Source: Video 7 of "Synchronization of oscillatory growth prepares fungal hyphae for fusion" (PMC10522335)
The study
The authors film living hyphae of the nematode-trapping fungus Arthrobotrys flagrans, alone and near possible fusion partners, to learn how the signalling that precedes cell fusion starts and is coordinated. They combine tagged proteins, gene deletions, calcium depletion and a mathematical model.

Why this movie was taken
It shows two tagged signalling proteins together in one growing hyphal tip, with no other hypha nearby. Green is SofT fused to GFP (the caption writes GFP-SofT, the text SofT-GFP), a protein needed for cell fusion; magenta is mCherry-tagged MakB, a MAP kinase. Earlier work on fusing hyphae found SofT at the plasma membrane and MakB in nuclei. One merged panel; the caption is printed above the image at the start. Spores were grown on thin low-nutrient agar and imaged by confocal microscopy (63x oil objective). The printed clock runs from 00:00 to 10:05, probably min:s. Scale bar 5 µm; the image is not the same size throughout, so use the bar in each frame.

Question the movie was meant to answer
Where are SofT and MakB in a lone growing hypha, do their signals change over time, and if so, how do the two relate?

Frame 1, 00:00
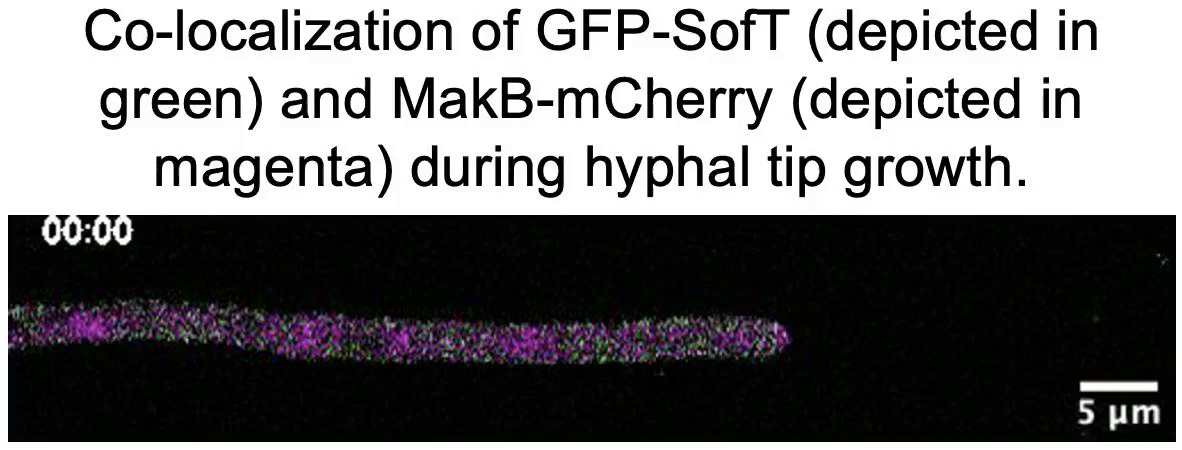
A single vegetative hypha of *A. flagrans* is extending with no partner nearby. Like other filamentous fungi, it grows by polarised exocytosis: vesicles deliver membrane and wall enzymes to the apex while turgor pushes the softened dome forward. SofT, the homologue of *Neurospora* SO, and the MAP kinase MakB both belong to the machinery of cell-to-cell communication. In fusing *Neurospora* germlings, SO and the MAK-2 kinase module take turns at the facing tips every few minutes, which is thought to let genetically identical cells alternate between sending and receiving a signal. The experiment asks whether a lone tip already runs such a rhythm, before anyone answers.

At this moment MakB is the protein concentrated at the tip, forming a small cap at the extreme apex of this roughly 2.5–3 µm wide hypha. MakB also gathers in several diffuse patches further back, the nearest about 17 µm behind the apex; these are probably nuclei, given its known nuclear localisation, though no nuclear marker confirms it. SofT shows no comparable apical cap and appears dispersed through the cytoplasm as weak, grainy signal, too noisy to judge any membrane association. One frame cannot tell whether this MakB-rich tip is a steady state or one phase of a cycle.

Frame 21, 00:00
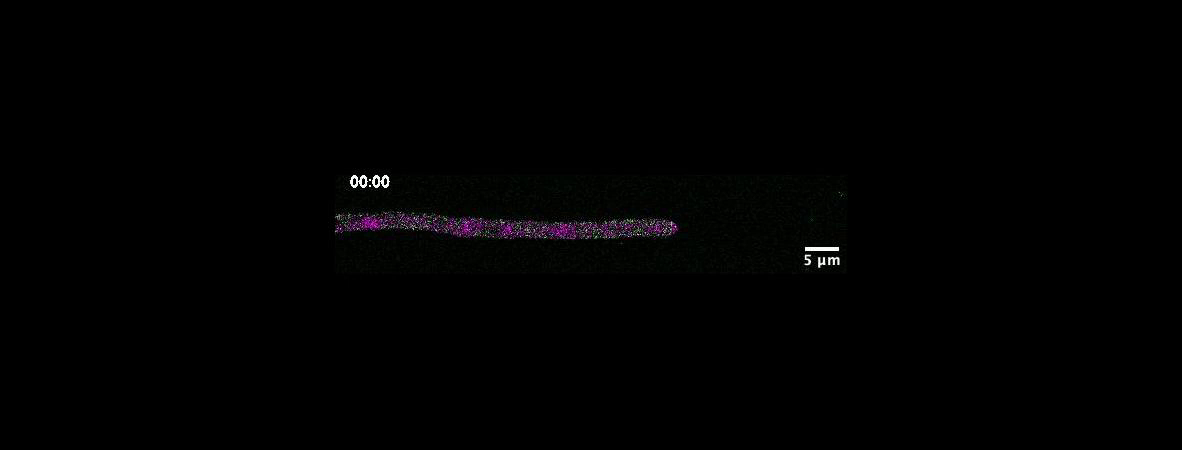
The hypha has not advanced and neither protein has moved, because the clock still reads 00:00 and this is the same moment shown at a smaller scale. Measured against the new scale bar, the hypha is still just under 3 µm wide, and MakB still marks the extreme apex and a series of patches roughly 17, 25, 31 and 45 µm behind it. Such a spaced row would fit several nuclei sharing one hyphal compartment, as is common in filamentous fungi, but that identity remains an inference.

SofT still shows no apical accumulation. This repeat view therefore gives a starting state, with MakB at the tip and SofT dispersed, but it says nothing about whether the tip signals oscillate. Testing that will need later time points showing MakB leaving the apex, SofT arriving, or both.

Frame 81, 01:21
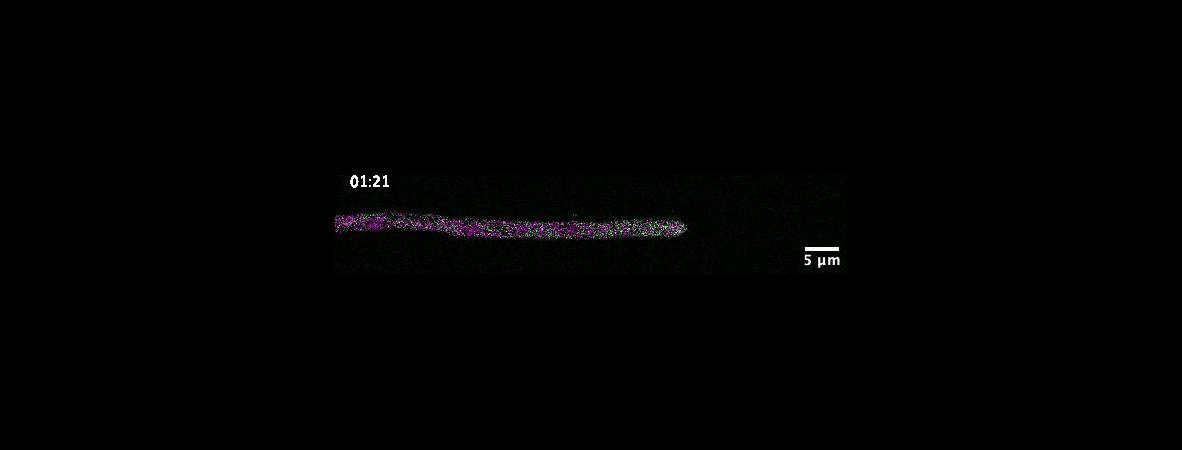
The lone tip binds SofT to its cortex and lets it go again, with MakB still at the apex when SofT arrives. SofT lines the flanks of the front few micrometres from about 00:13, is strongest at 00:20-00:34 and has lost that outline by 00:47. MakB stays at the extreme apex until about 00:27, weakening as SofT gathers behind it, so the two share the tip in neighbouring zones rather than swapping places. SofT then rises in the cytoplasm, most at the front by 00:47, and is grainy through the whole front by 01:21. This order fits release from the membrane followed by spread back along the hypha, not recruitment to the tip.

MakB's patches are sharpest at 00:13-00:27, while SofT is cortical, and blend into the surrounding cytoplasm by 01:21. If they are nuclei, MakB is probably leaving them as SofT leaves the membrane; drift out of focus or bleaching could also blur them, but would not explain SofT's redistribution. One round is not yet a cycle, and its return would have to be seen.

The hypha extends about 1.2 µm in 81 s, roughly 0.9 µm/min, so apical exocytosis continues.

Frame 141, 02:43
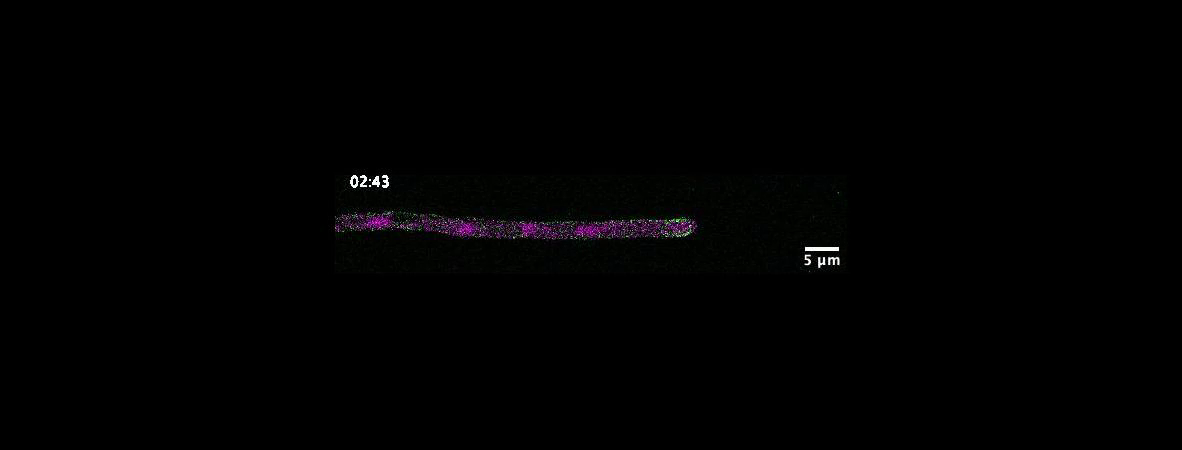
The hypha is again moving SofT to the apical cortex and MakB into the probable nuclei, as it did at 00:13-00:34. SofT stays diffuse until about 02:09, begins to mark the flanks at 02:16-02:23 and by 02:43 forms a bright outline of the dome, as expected if it binds the plasma membrane. This is its second binding, about 2.3 min after the first, so the SofT cycle of binding, release and rebinding has now closed once without a partner.

MakB reaches the tip slightly ahead of SofT: it becomes prominent in the dome and at the extreme apex by about 02:16-02:36, framed by SofT, though without a cap as clear as at 00:00. MakB's patches strengthen over the same minute, now about 16, 25, 33 and 46 µm behind the apex. Their return rules out bleaching as the main cause of the earlier fading and fits MakB re-entering nuclei. A focus shift toward the hypha's midplane could sharpen patches and edges together, but would less easily explain SofT's apical bias.

The tip grows about 1.4 µm, still near 1 µm/min, so the redistribution does not require growth to pause.

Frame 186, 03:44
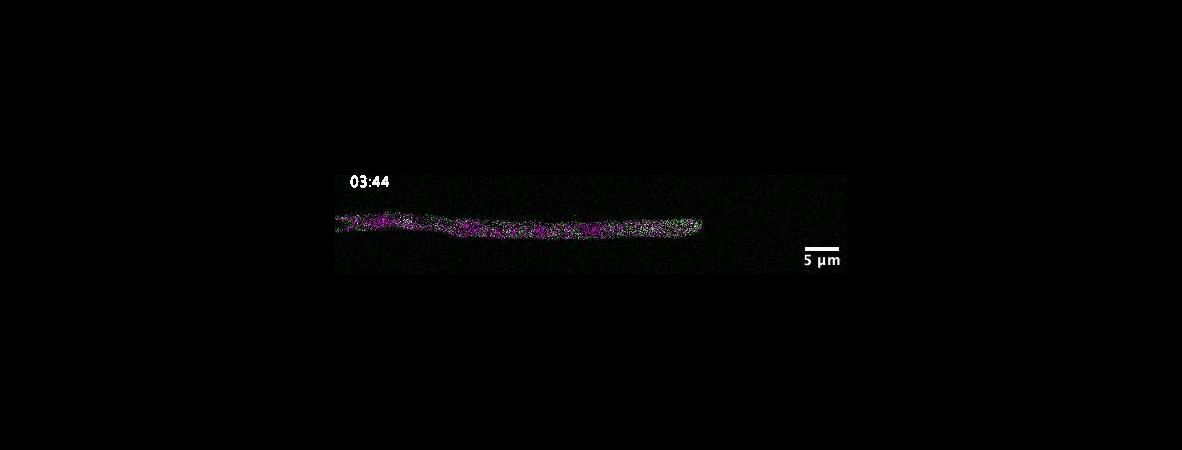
The hypha lets both proteins back out of their separate compartments, the second such release after the one at 00:41-00:47. SofT's outline lasts to about 02:50, weakens by 03:03-03:10 and is gone by 03:24, leaving grainy signal through roughly the front 10 µm. The front's share of SofT is greatest near 03:03 and then evens out, which fits release from the apical membrane into nearby cytoplasm and spread toward the rear, though fresh delivery to the tip could contribute. MakB's patches soften more slowly and are clearly blurred by 03:37-03:44 without vanishing, as expected if some MakB leaves the probable nuclei. A focus shift off the midplane could blur edges and patches together, but would not readily explain the renewed SofT bias toward the front.

This state repeats 01:21, about 2.4 min earlier, so both halves of the SofT cycle have now recurred. MakB leaves at most a faint mark near the apex at 03:10, so its visit to the tip has ended too.

The tip advances about 0.9 µm, and the patches shift forward too, roughly keeping their spacing behind it, which fits nuclei migrating with the growing tip.

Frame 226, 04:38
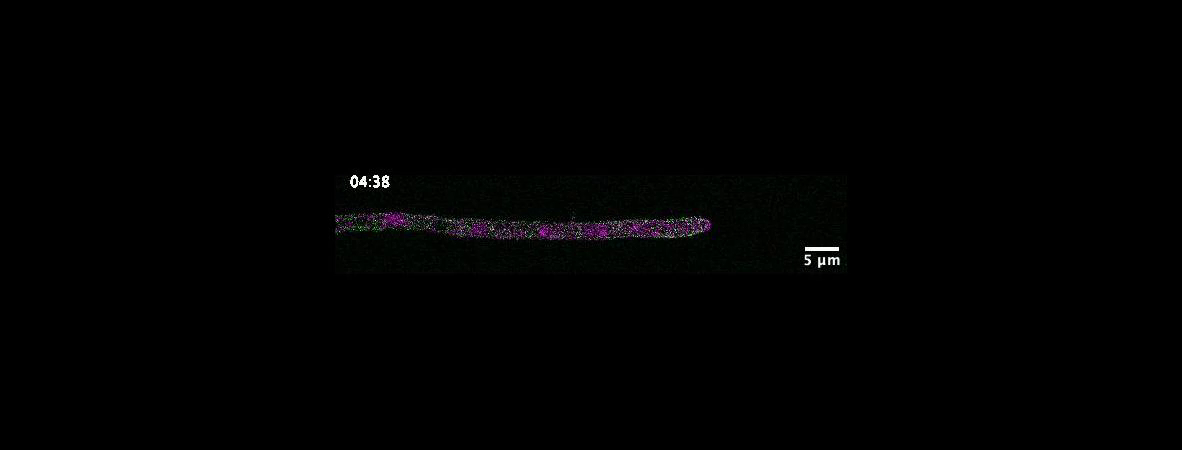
The lone tip brings MakB back to its apex just as SofT starts to return to the membrane. SofT stays relatively enriched in the front cytoplasm until about 04:18. A trace of MakB marks the extreme apex at 04:25, and by 04:38 MakB forms a small clear cap there while SofT's frontal bias fades and its first thin line appears along a flank. MakB has now reached the apex near 00:00, 02:30 and 04:38, so its visits come about 2.2 min apart, close to SofT's own pace, and slightly before SofT's outline is full. The visits are brief and noisy, so their exact timing is less secure than SofT's.

MakB's patches also sharpen by 04:38, so MakB is probably concentrating in nuclei and at the apex together. This argues against a simple shuttle in which the tip gains what the nuclei lose. Refocusing could sharpen patches, but would not easily place MakB at the extreme apex.

The tip advances about 1.2 µm, and the patches keep pace roughly 16, 24, 34 and 46 µm behind it.

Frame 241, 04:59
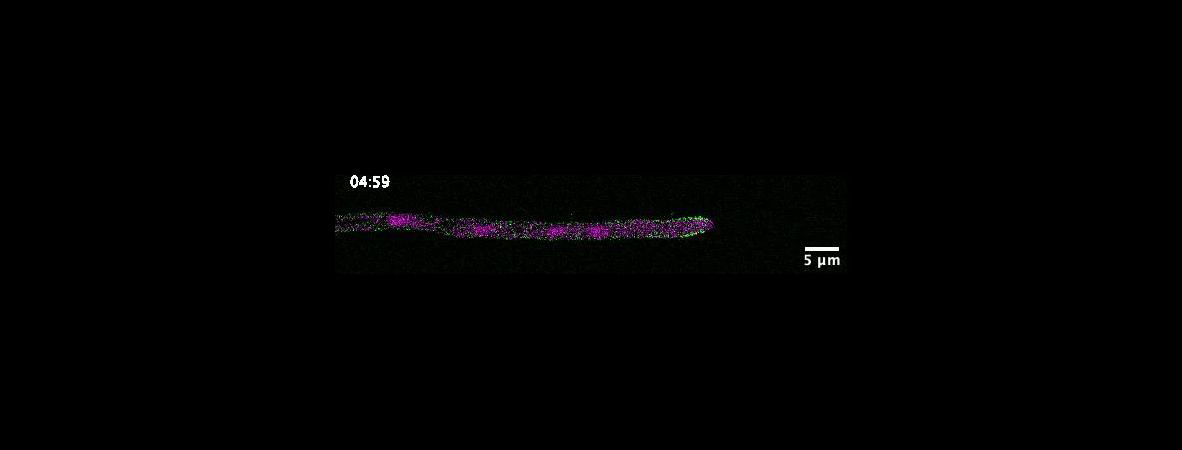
The hypha sorts the two proteins into separate places for the third time, with SofT and MakB sharing the tip. SofT gathers along the cortex on the flanks of the dome from about 04:45 and outlines them fully by 04:59, while MakB keeps a small, fading cap at the extreme apex. MakB therefore persists for about 20 s and SofT's return does not require it to leave first: the two occupy neighbouring membrane zones with overlapping timing, as at 00:13-00:27.

MakB's patches also sharpen, about 17, 23, 34 and 46 µm behind the apex, so probable nuclear enrichment again accompanies cortical SofT, as at 00:20 and 02:43. Better focus could sharpen both, but would not explain why SofT collects mainly at the tip flanks. SofT's outline is now fullest about 2.3 min after the last one, the same interval as between the first two.

The tip advances about 0.3 µm, so growth continues.

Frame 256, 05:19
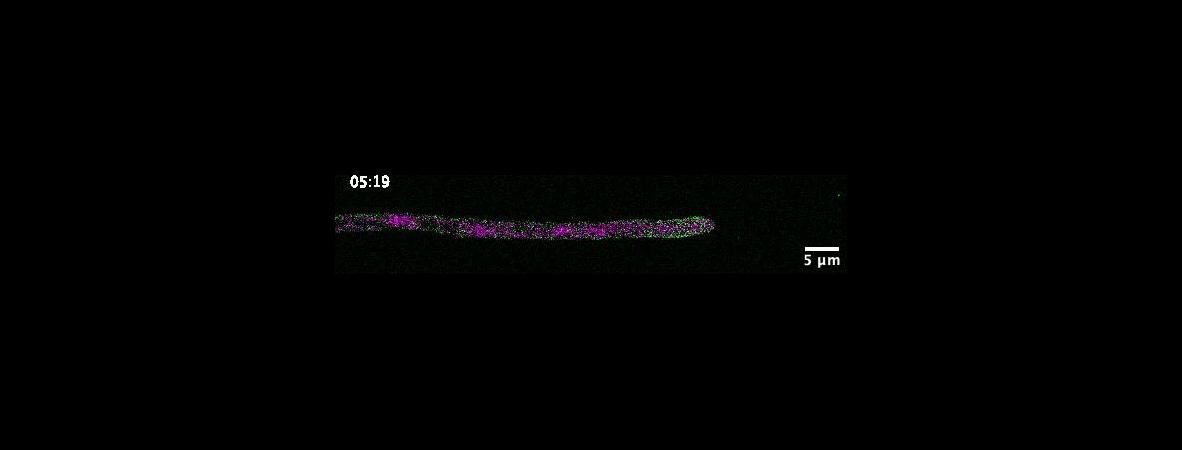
The hypha begins to let SofT off the apical cortex, its third release. SofT's outline is full at 04:59-05:06, weakens from 05:12 and by 05:19 is broken, with a line still present along one flank and grainy signal through roughly the front 8 µm. The release is therefore gradual and only partly done. The full outline has lasted about 35 s, from 04:39-04:45 to 05:12, and its weakening follows the previous one by about 2.2 min. The front's share of SofT is greatest now, as expected if protein coming off the membrane first fills the cytoplasm next to it.

MakB's apical cap also weakens to at most a faint mark, so MakB leaves the apex a little before SofT has left the flanks. MakB's patches stay as distinct as during binding, so MakB probably leaves the nuclei later than SofT starts to leave the membrane. A small focus shift could blur the cortex, but would have blurred the patches too.

The tip advances about 0.3 µm, so extension continues near 1 µm/min.

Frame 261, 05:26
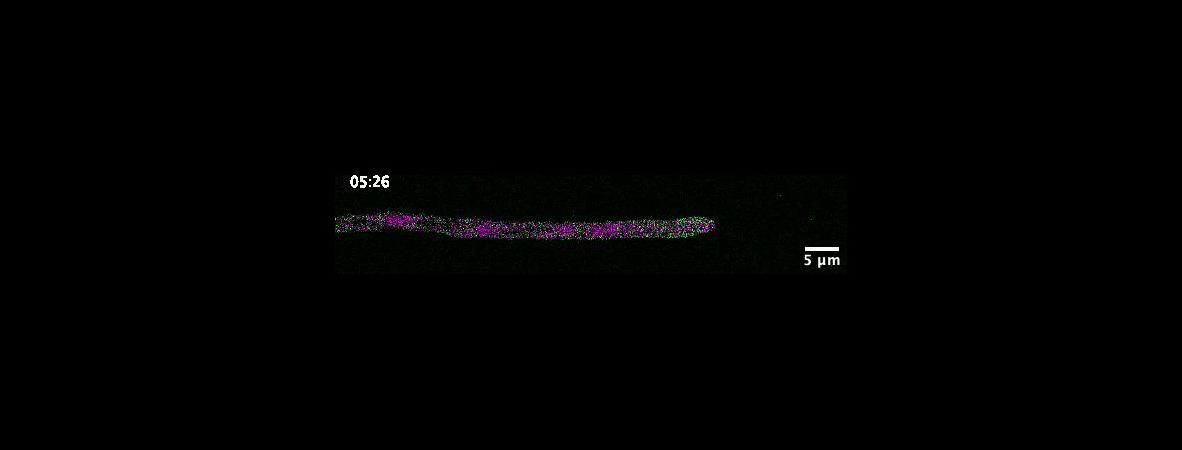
The hypha stays in the half-released state it reached at 05:19, with no new exchange at the tip in these 7 s. SofT is grainy and biased toward the front 5-8 µm, and brighter grains still lie along the flanks without forming a continuous outline; these are probably the last of the bound SofT, not renewed binding. MakB has no clear apical cap.

MakB's patches remain distinct, the one nearest the tip about 3-4 µm long and 14-17 µm behind the apex, with three more further back. If these are nuclei, they still hold MakB while SofT is coming off the cortex, so nuclear release seems to lag the start of membrane release.

Tip advance is too small to measure; at about 1 µm/min, only 0.1 µm is expected, so this does not indicate a growth pause.

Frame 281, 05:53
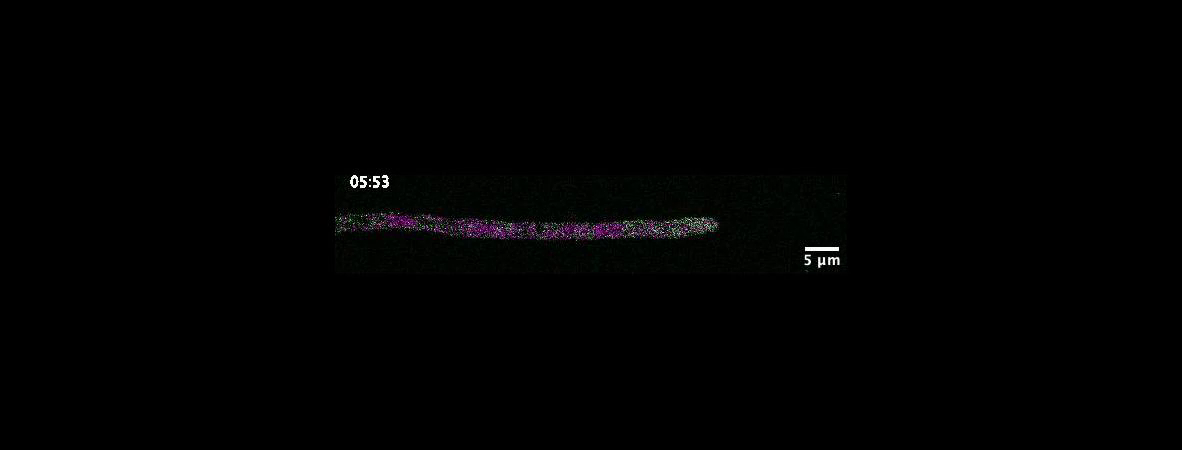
The hypha completes the third release of SofT from its tip membrane, and MakB now loosens from the probable nuclei. SofT's flank grains are still visible at 05:33. From 05:40 they give way to fine, mixed signal through the front 10 µm or so, and by 05:53 the apex itself is pale, as if SofT and MakB overlap there. SofT rises inside the dome while the outline fades, and its excess over the rest of the hypha is already shrinking, so it is probably coming off the membrane and spreading rearward. MakB forms no distinct apical cap.

This tip repeats the dispersed states at 01:21 and 03:44, each a little over 2 min apart.

MakB's patches become broader and less sharply bounded between 05:26 and 05:53, still about 16, 22, 34 and 46 µm behind the apex. They did the same after the two earlier releases, so partial exit of MakB from nuclei is the likelier reading, although single frames flicker.

The tip advances about 0.4 µm, so growth continues at nearly the same rate.

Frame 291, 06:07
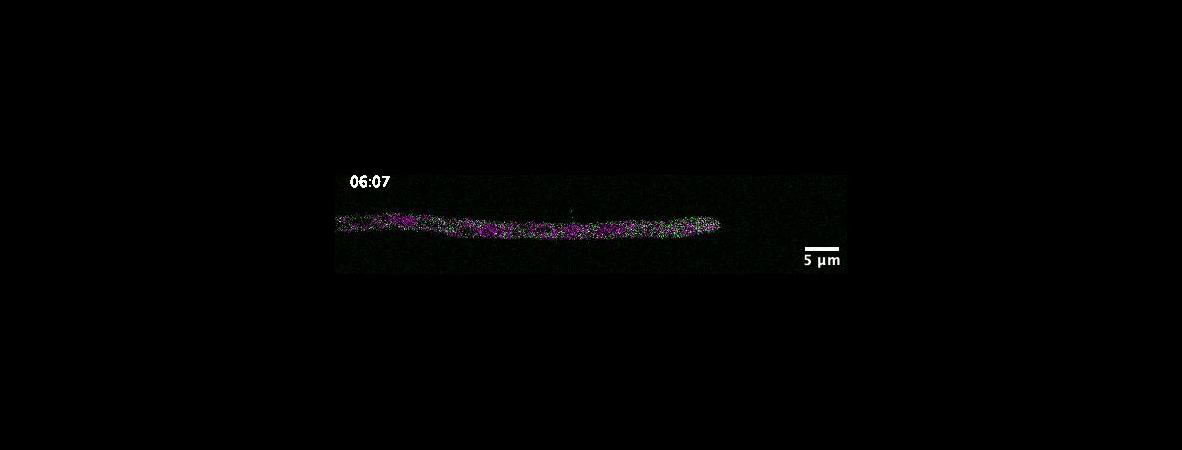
The hypha keeps SofT dispersed in the cytoplasm behind the tip, and neither protein switches compartment in these 14 s. SofT remains grainy through roughly the front 8-10 µm, with no continuous cortical outline, and MakB builds no distinct apical cap. This is the quiet part of the cycle, in which SofT is available in the cytoplasm but not bound to the membrane.

MakB's patches, still about 16, 22, 33 and 46 µm behind the apex, persist but stand out less than they did at 04:59-05:26, as they did in the earlier dispersed phases. MakB therefore probably stays partly released from the nuclei while SofT is off the membrane.

SofT has outlined the cortex from about 00:13, 02:20 and 04:40, so another outline near 07:00 would support a rhythm of roughly 2.3 min, and MakB's return to the apex and nuclei at the same time would show that it shares that pace.

The tip advances about 0.3 µm, so growth continues near 1 µm/min.

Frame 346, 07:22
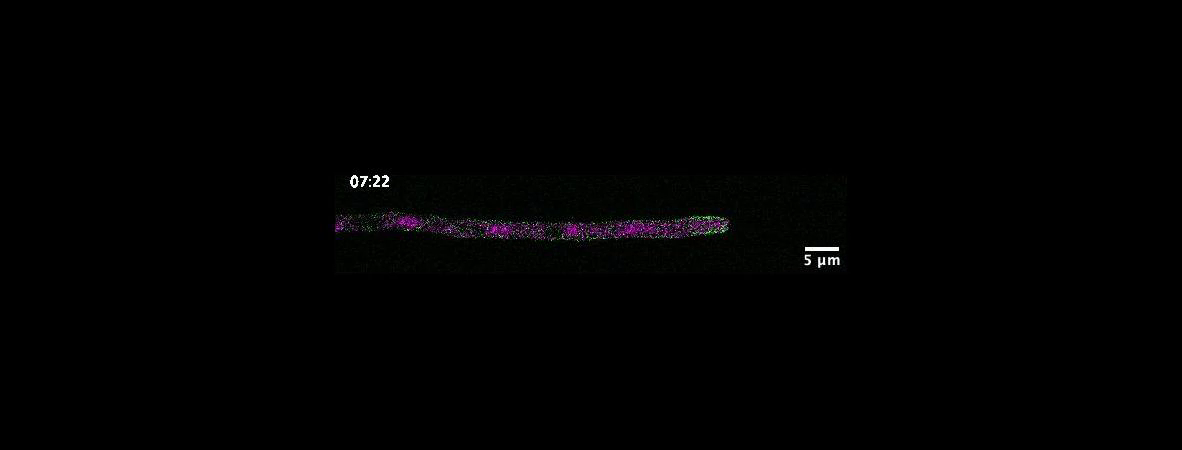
The lone tip puts SofT back on its apical cortex for a fourth time, close to the expected 07:00. SofT stays dispersed until 06:41, begins to mark the flanks at 06:54, is strong on one flank by 07:01-07:08, and lines both sides of the front 5-6 µm by 07:15-07:22. The outline was fullest near 00:27, 02:43, 04:59 and now about 07:08, so SofT cycles every 2.2-2.3 min without a partner.

MakB's patches are diffuse at 06:41 and sharpen as SofT binds, as in the earlier rounds, so MakB probably enters nuclei while SofT joins the membrane. Refocusing could sharpen both, but would have to recur in step. MakB also becomes prominent inside the dome from 06:54 and touches the extreme apex at about 07:15, although this visit is weaker than the caps at 00:00 and 04:38. Part of that prominence may come from SofT leaving the interior.

The leading patch advances more than 3 µm while the next barely moves, so probable nuclei migrate partly independently. The tip grows about 1.3 µm.

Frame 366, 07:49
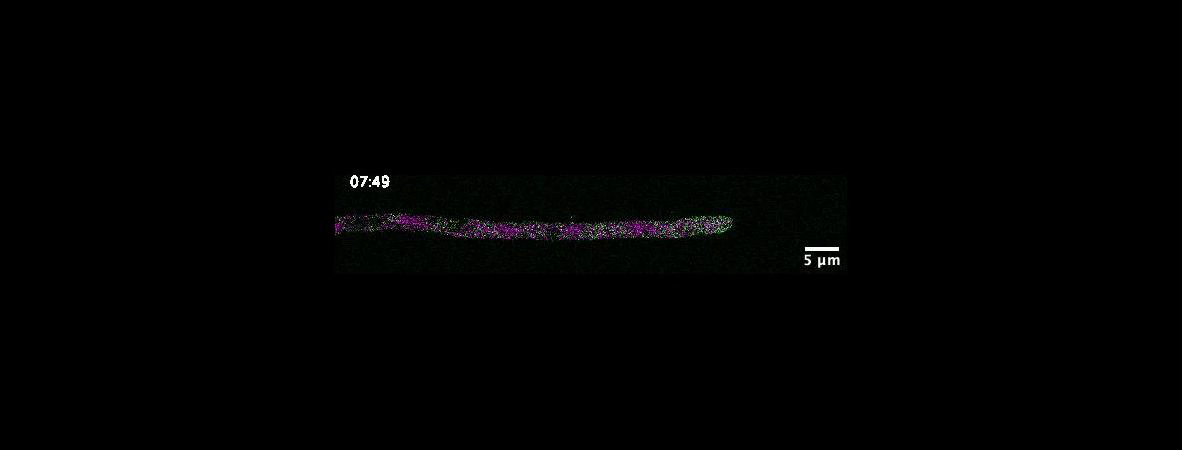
The hypha releases SofT from its apical cortex for the fourth time. SofT still lines the flanks through 07:35, loses most of that outline by 07:42, and by 07:49 is grainy signal through roughly the front 8 µm. The outline has lasted about 40 s. The front's share of SofT is greatest near 07:35, as the outline weakens, which again fits membrane-bound protein returning to the cytoplasm next to it. This release comes about 2.3 min after the one that began at 05:12, which itself followed the 03:03 one by 2.2 min.

MakB's patches, about 13, 23, 33 and 47 µm behind the apex, become broader and less sharply bounded by 07:49 but persist. Because they have done this after every SofT release so far, partial exit from nuclei is a better reading than focus or noise. MakB mixes with SofT in the dome and no longer marks the apex, so it has left the tip first.

The tip grows about 0.4 µm, so extension continues through the release.

